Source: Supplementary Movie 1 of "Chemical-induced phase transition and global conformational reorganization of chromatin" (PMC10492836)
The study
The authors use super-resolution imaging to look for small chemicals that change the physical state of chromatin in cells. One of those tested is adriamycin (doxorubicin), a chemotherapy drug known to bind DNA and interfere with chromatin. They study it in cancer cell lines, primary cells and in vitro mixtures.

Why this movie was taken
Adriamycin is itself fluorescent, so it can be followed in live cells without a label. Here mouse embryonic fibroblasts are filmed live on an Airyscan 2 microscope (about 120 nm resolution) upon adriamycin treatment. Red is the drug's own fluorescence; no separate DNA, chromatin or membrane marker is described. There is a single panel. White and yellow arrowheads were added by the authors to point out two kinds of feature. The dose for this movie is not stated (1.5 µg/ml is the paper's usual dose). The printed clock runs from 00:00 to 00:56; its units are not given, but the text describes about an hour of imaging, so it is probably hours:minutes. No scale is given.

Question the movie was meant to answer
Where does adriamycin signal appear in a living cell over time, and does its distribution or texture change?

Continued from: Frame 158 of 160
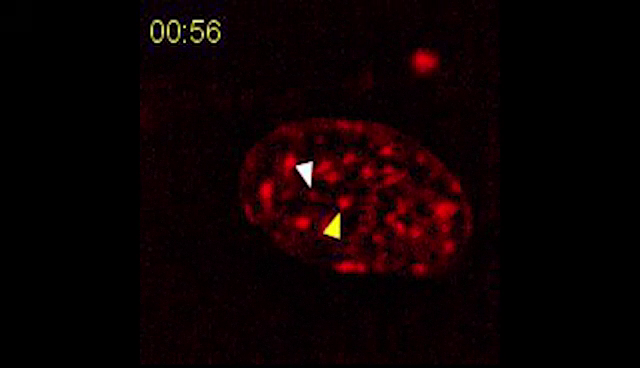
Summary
Adriamycin crosses the fibroblast membrane mainly in its uncharged form and intercalates into nuclear DNA, which quenches much of its fluorescence, so brightness does not count molecules. Neither cell showed drug in a recognisable compartment at 00:00 or 00:04. At 00:10 weak foci and a faint nuclear haze rose together, and the nucleus became distinct from 00:14. In the first cell, the same foci brightened to 00:40, then turned together with the nucleus by about four degrees by 00:46, which ties them to chromatin. They kept their arrangement without visible fusion to 00:56. In the second cell, foci also brightened in place while the chromatin between them and a peripheral rim became clearer by 00:50. One marked focus appeared only at 00:20 to 00:24, but then brightened on the same schedule as other foci. Loading of existing dense chromatin, probably including chromocenters, explains most of what is seen; drug-induced clustering may add to it. Little drug was visible outside the nuclei, apart from scattered spots, a brief patch at the edge of the first field and one bright body near the second nucleus.

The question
The movie answers this partly. Where the drug goes is clear: visible adriamycin becomes concentrated in the nucleus, in bright foci over weaker nucleoplasmic signal, with few extranuclear spots (no nuclear signal at frames 26 and 110; early foci and haze at 31, 39 and 111; filled nuclei at 73 and 158). Its texture also changes, from faint spots and haze to a contrasted pattern of foci, granules and rim (frames 41–76 and 131–156). The authors sort the features into "large dense" (yellow) and "small fibrous" (white); the yellow-marked foci are clear, while the white-marked sites stay faint and close to the surrounding texture. Whether chromatin itself condenses is not settled. The surroundings darken while the foci brighten, so the display scale probably changes between exposures and only relative gains are safe. Without a DNA marker, filling of existing sites, altered quenching and focus change remain possible. The authors' separate test-tube movie shows branched clumps appearing in native chromatin after adriamycin, so condensation by the drug is plausible, but that movie shows no untreated control.

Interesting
1. Foci that appear early and late seem to load on one timetable. In the second nucleus the late-looking yellow-marked focus reached half its final brightness at about 33 minutes, against a median of 30 for 41 foci (middle half 29 to 35). Its lateness is what a dimmer site crossing the detection level would give. Confidence is moderate, because the display scale changes and the brightest foci approach its ceiling. Label histone H2B or satellite DNA before treatment, and ask whether each focus was already dense before drug arrived.

2. Linked foci persist without rounding: a pair in the first cell becomes rod-like, and a pair in the second closes into a bar by 00:56. This suggests a tethered chromatin scaffold, as found for mouse heterochromatin foci, which resemble collapsed polymer globules more than liquid droplets (PMC7163299). Yet the drug itself is not locked in: in the authors' bleaching movie one focus regained about two thirds of its lost signal by 03:10 on the clock, probably minutes:seconds, and another recovered only partly. Bleaching half a focus in cells with labelled H2B would show whether the chromatin moves as well as the drug.

3. The bright body outside the second nucleus travels about half a nuclear length past it between 00:30 and 00:50, then loses about a quarter of its signal by 00:56. It could be a large acidic compartment, a drug-rich fragment or debris; its independent motion is clear, its identity is not. A lysosome marker, a DNA label and bafilomycin, which blocks acidification, would distinguish these.

